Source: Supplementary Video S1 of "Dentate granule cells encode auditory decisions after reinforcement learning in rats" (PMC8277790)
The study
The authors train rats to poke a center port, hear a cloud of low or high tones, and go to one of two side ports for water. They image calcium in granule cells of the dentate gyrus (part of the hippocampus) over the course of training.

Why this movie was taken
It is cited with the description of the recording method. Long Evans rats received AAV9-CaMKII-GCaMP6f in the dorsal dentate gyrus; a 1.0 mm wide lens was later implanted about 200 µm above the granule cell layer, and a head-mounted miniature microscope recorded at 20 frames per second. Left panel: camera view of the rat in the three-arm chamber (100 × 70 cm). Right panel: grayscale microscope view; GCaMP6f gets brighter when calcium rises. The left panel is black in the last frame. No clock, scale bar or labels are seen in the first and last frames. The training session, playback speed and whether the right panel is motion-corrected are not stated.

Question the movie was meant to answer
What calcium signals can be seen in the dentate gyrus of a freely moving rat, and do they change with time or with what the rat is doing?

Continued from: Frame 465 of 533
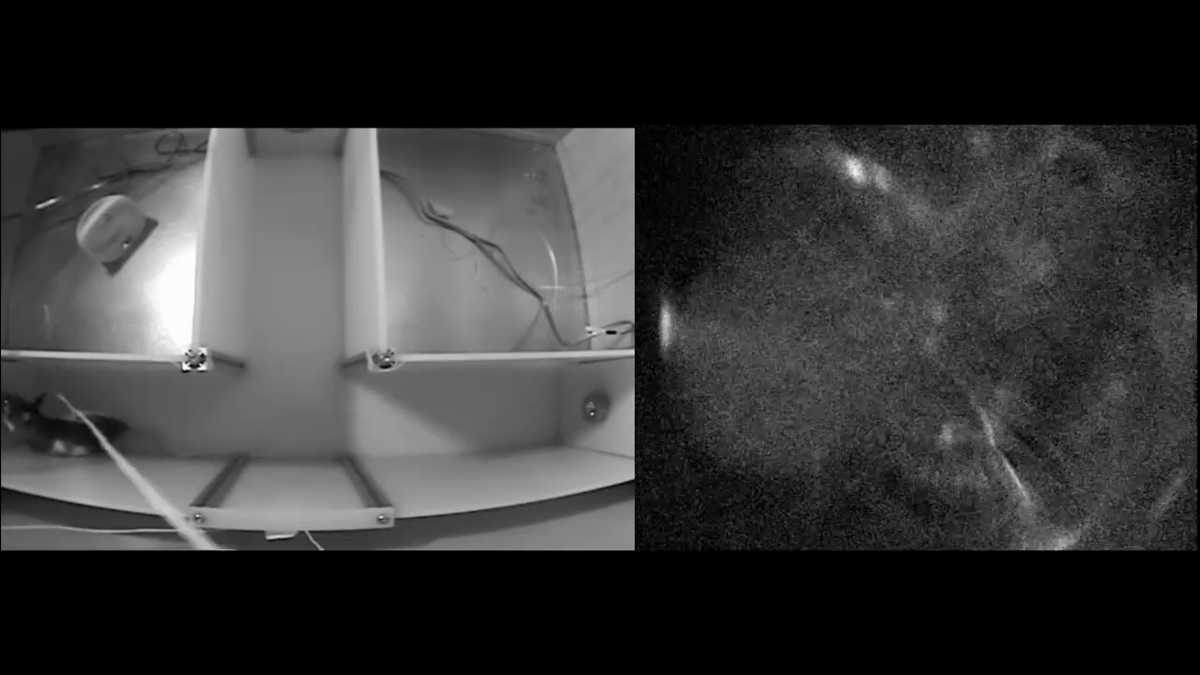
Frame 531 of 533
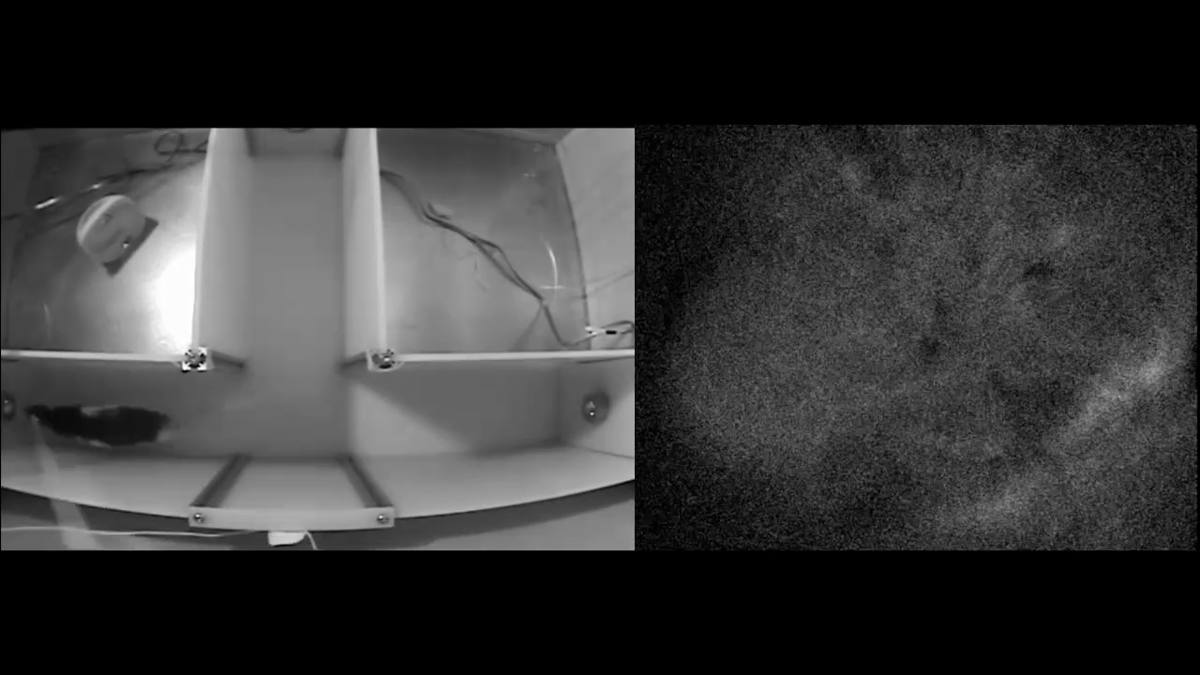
The cells run a second pass within the same stop, only about 36 frames after the last, so the wait between passes can halve. After the kinked process fades and a soma with short branches dims, the multipolar soma fires more strongly than at any earlier time, with thick processes on opposite sides. A thin straight process below it then lights for a few frames; it follows a different path from the kinked one. The edge cell with the tapering process bursts, then the radial soma and the marginal pair. The opposite edge cell flares with its fan of glow about 12 frames after the tapering-process cell, as the rat begins to leave. The kinked process is not clearly seen this time.

During the departure run the source inside the broad band flares and fades, as after earlier passes. Then the field goes quiet through the central-arm visit and return, apart from one soma that flashes and dims as the rat leaves the central arm's end. The diffuse band strengthens meanwhile, so one active cell cannot explain all of it; shared neuropil input, focus or blood volume remain possible.

Across the movie the same cells fire in nearly the same order during stops in both arms, turns and runs. That argues for an internally paced sequence, whose start the rat's behaviour may influence but does not fix.

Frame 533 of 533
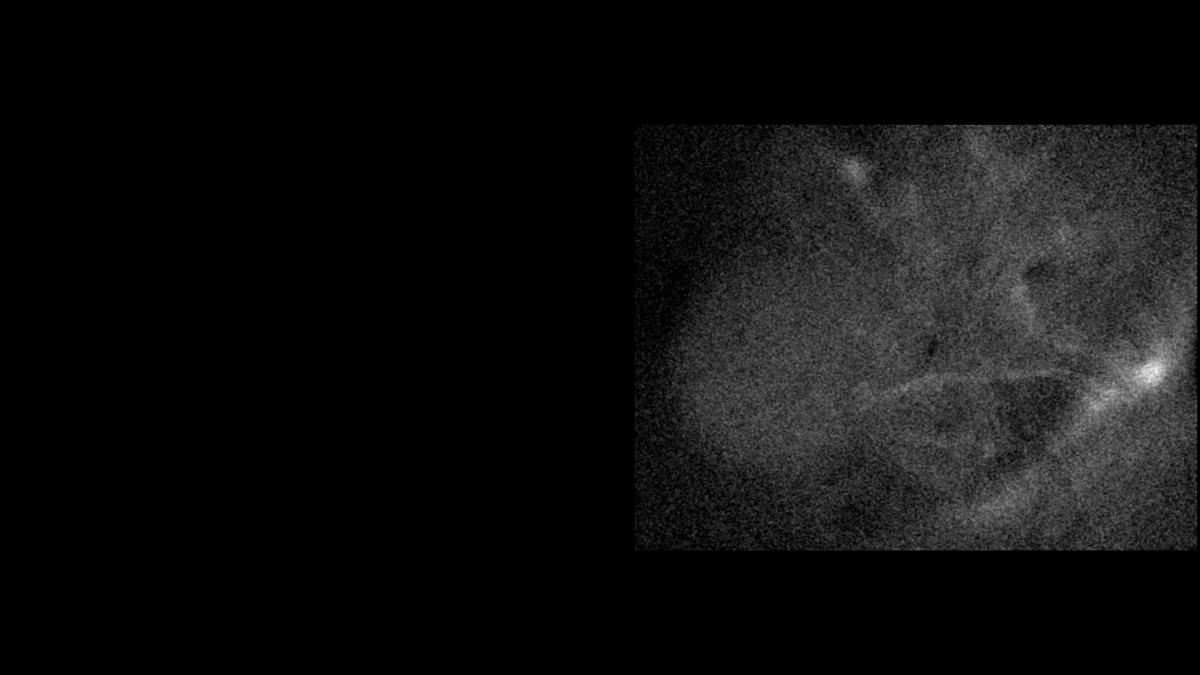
The cells break their quiet as the rat is still running up to the side port, so this firing begins at arrival instead of well into the stop. The source within the broad band brightens steeply over the last three frames, while the marginal soma at the opposite side of the field strengthens from background, so at least two well-separated cells are involved.

A long, thin process appears with the band source and then sharpens, and a second, fainter process emerges last. Both lead to that source, along the same paths as the two processes seen when the band source burst during the long stop in the opposite arm. They are therefore probably dendrites of this one cell, filled as a burst spreads back from its soma, though local dendritic spikes could contribute. A vessel-like dark mark also looks crisper by the end, so a small focus change may have helped reveal them.

This cell usually fired soon after the opposite edge cell, at the end of a pass. Here it fires more than 30 frames after that cell and without the rest of the sequence, so it can also be recruited alone. The camera view is black in the last frame, so what the rat does next, including drinking, is unseen.

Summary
Granule cells receive cortical input and relay it to CA3; elsewhere, strong inhibition is known to keep most of them silent. Here a few cells fire at a time, each brightening and fading in place. They do so in an order that repeats. An edge cell with a thick tapering process bursts eight times, peaking near frames 10, 87, 161, 239, 289, 364, 452 and 488. It is usually preceded by a multipolar soma and another edge source. In six passes the opposite edge cell peaks 12–13 frames later (23, 99, 173, 376, 464, 500), and a kinked process often lights 12–15 frames after the tapering-process cell (25, 101, 253, 301, 378, 466). Two passes (239 and 289) take a different second half. Four of the seven gaps last 74–78 frames; the others are 50, 88 and 36. A source in a broad band often flares after a pass (106, 186, 385, 510), and long quiet follows (around 41–70, 191–220, 401–435). Thin processes often fade before somata, consistent with faster calcium clearance. Playback speed is unknown, so frame numbers are the only clock.

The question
The movie clearly shows calcium transients in separate somata and processes of a freely moving rat. They change with time in a repeating sequence. The link to what the rat is doing is loose. The first four bursts of the tapering-process cell come 7, 17, 26 and 38 frames before the rat reaches the probable centre port, so the sequence slips relative to the trips. Six of eight bursts fall in side-port stops, but stops fill about 58% of the movie. The same order appears in both arms, and parts of it occur during turns, runs and at the centre port. Quiet arrivals followed by firing may therefore arise partly because the sequence and the trips have similar periods. Tones, licking and reward cannot be seen, and they could still influence when a pass starts. Simple refocusing explains the flashes poorly, because light in a wide area around active somata falls to background between them, but focus, blood volume or image scaling may affect diffuse signals. Changes over training cannot be judged from one clip.

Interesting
1. The dentate cells may be paced from within. Slower repeating sequences that span running and rest occur in mouse entorhinal cortex (PMC10781645), an input to these cells. Confidence is high that the order repeats and low about its source. Recording both regions together, with trials of varied length and the rat resting outside the task, would test it. Indicator-induced waves were reported in CA1 and CA3 but not dentate gyrus (PMC11265795), and here lag does not grow with distance; a low-expression control would still help.

2. Some active cells may not be typical granule cells. The multipolar soma (149, 441, 477) has thick processes in the plane of view, and a hilar mossy cell is possible, since mossy cells have wider proximal dendrites (PMC3572871). Confidence is low; histology of the imaged cells or cell-type-specific labelling would decide.

3. A broad band tends to brighten when somata are quiet (41–70, 191–220, 401–435). It could be shared synaptic input with somata held back by inhibition, but it also contains at least one cell with long converging processes (106, 385, 533). Confidence is low, since somata and band sometimes overlap (261–266). A calcium-independent reference channel would test for artefact, and interneuron imaging or silencing would test inhibition.

